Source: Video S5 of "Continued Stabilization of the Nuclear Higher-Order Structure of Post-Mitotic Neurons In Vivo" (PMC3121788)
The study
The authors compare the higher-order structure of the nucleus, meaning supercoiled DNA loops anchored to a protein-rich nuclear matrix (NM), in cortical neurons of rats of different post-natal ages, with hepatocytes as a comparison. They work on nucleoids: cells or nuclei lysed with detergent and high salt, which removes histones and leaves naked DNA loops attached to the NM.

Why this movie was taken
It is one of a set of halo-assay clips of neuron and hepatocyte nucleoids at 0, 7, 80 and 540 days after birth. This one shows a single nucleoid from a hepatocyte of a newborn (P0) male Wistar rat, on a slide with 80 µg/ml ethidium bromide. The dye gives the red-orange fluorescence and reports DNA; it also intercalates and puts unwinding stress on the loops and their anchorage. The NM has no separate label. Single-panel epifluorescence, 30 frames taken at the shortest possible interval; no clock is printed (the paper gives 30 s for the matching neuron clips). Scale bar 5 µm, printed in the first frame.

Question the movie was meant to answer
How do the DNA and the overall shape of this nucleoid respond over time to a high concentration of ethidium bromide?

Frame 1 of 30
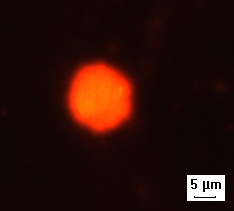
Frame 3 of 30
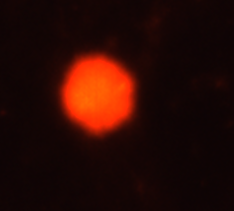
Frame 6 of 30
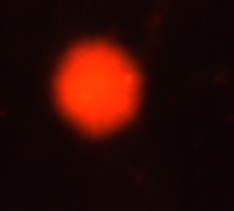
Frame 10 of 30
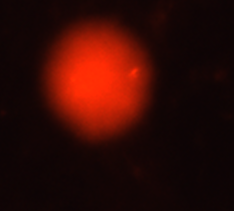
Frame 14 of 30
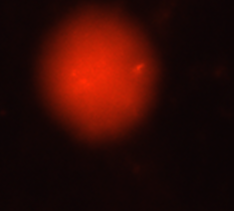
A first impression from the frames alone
The DNA swells as one coreless body instead of shedding a halo around a surviving matrix. Seen: the DNA body roughly doubles in width and thins smoothly from centre to edge. No sharp core-halo boundary, gap or detached fragment appears, and internal landmarks move apart too. Known: a halo assay on a surviving matrix normally leaves a compact core inside the spread loops, and published work reports complete matrix disintegration in newborn hepatocytes. Inference: the anchoring scaffold is itself extensible or has come apart while DNA entanglement keeps the body continuous. If so, 'disintegrated' may really mean a change from solid scaffold to a soft, connected gel.

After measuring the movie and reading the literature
Newborn liver-cell DNA swells without leaving a core
In the one newborn rat liver nucleoid filmed, a DNA-unwinding dye makes the DNA mass swell about two-fold as one continuous body with no dense core seen, which the authors already describe as the scaffold falling apart, although the movie alone cannot tell a broken scaffold from a stretched one.

A nucleoid is a nucleus stripped of histones, with bare DNA loops held on a protein scaffold. Ethidium unwinds the loops, which normally spread as a halo around a core that stays put. Three tests that would decide what happened here cannot be run: no scaffold label, no dye washout, and no second newborn hepatocyte. What follows is one nucleoid.

The observation holds. Red is clipped in the first 14 frames, so I rebuilt brightness from the unclipped green channel. The half-maximum width doubles, 12.4 to 24.3 µm, the centre dims four-fold and total signal falls 9%: DNA spreads rather than leaves. One smooth body fits the last frame. A fitted core holds 0.1% of the signal; added artificial cores show that about 3% is the safe detection limit. The same fit finds cores of 3.4 to 24% in 5 of 5 other nucleoids; the lowest, P7 hepatocyte, lies close to that limit but has a plainly visible core. Those movies are other ages or neurons, and most start at a different stage of halo growth.

The interior also moves. Two of three spot pairs separate, by 1.55 and 1.70 times, while the body widens 1.80 times. In the P7 hepatocyte 2 of 2 side spots keep their distance from the core as the halo grows. Against a uniformly stretching gel, the third pair does not clearly widen, the interior lags early, and the outer edge outruns the interior throughout. Some background specks move, so flow contributes, and rotation in depth cannot be seen.

My reading, an inference, is that the scaffold yields, about 80% likely. The first reader's further step, a soft connected gel instead of disintegration, is not shown: loose but entangled DNA would spread the same way. A DNA-poor matrix hidden in the glow remains possible. Light-induced breaks may help; they undo ethidium halos within 60 s, but those halos lose DNA.

The source paper reports the event: P0 and P7 hepatocyte nucleoids are 'destroyed', and this movie's legend says 'complete disintegration of the NM'. The group's 2009 review says so too and describes lamins rising with age. Figures 1 and 7 show no such nucleoid. In the passages read, neither paper measures the swelling.

Verdict: sound observation, essentially in print. What is left is a set of numbers for one nucleoid and a caution that DNA alone does not show disintegration. A lamin label with dye washout would separate stretched from broken.

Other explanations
1. Original-size protein matrix survives, poor in DNA and hence invisible (about 15%). For: no protein label; outside expands faster than inside, as a loop halo would; small cores under about 3% are not excluded. Against: R-L1 and R-L2 separate 1.55x and 1.70x.
2. Light-induced DNA breaks (10-15% as main cause, overlapping yielding). For: halos under 546 nm light decay over 60 s. Against: 9% signal loss, and 5 of 5 other nucleoids keep cores; equal light dose is not documented.
3. Defocus (about 3%). Against: spots get clearer and signal is kept. Only one focal plane exists.
4. Saturation hiding a core (about 2%). Against: frames 16-30 have no clipped pixels.
5. Flow, slide attachment or rotation moves the spots. Specks move 9-17 px; not fully excluded as a contribution.
6. Different starting point: in the five other movies a halo is already present or faint at frame 1, whereas this one starts almost without, so stages are not matched. Against as full cause: no core appears by frame 30.
7. Wrong cell type or damaged nucleus; newborn liver also holds blood-forming cells (established knowledge). Cannot be excluded with one nucleoid.

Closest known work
Nearest: PMC3121788 (source, opened): same movie, described as complete disintegration; no measurement, no gel reading.
PMC2806039 (opened): same group's 2009 review; P0 hepatocyte nucleoids show 'complete disintegration', P7 'severe fracturing', citing Maya-Mendoza 2005 (not opened, not found by search). It describes immature matrix as 'unconnected, merely clustered' fibres and lamins rising with age, close to a soft-scaffold reading.
PMC5526987 (passages opened): ethidium halos lose DNA and fail over 60 s; here most signal is kept.
PMC3037911 (passages opened): normal hepatocyte halos.
PMC8933507 (abstract only): elastic low-salt swelling of nuclei, histones present.
Left as new: only the numbers (swelling, core limit, landmark motion) for one nucleoid, and the caution that they do not separate broken from stretched.

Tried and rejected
Sum-of-channels diameters understated swelling because red clips; replaced by green-rebuilt intensity. A first track of 8 candidate spots gave, for the 6 fitted, scale 1.12 with 3-6 px residuals; several of those peaks look like noise or edge and are not used as landmarks. Over frames 12-30 its pair ratios ranged from 0.99 to 1.47. Perfectly uniform dilation is rejected: interior lags the edge, L1-L2 does not clearly widen, and profiles are not self-similar, the fitted exponent falling from 3.8 to 2.3. Claims withdrawn on recheck: a core limit of 1% (now about 3%), and landmarks staying proportional as a general rule (true for R-L1 only). Protein label, washout and repeat at the same age could not be tested.

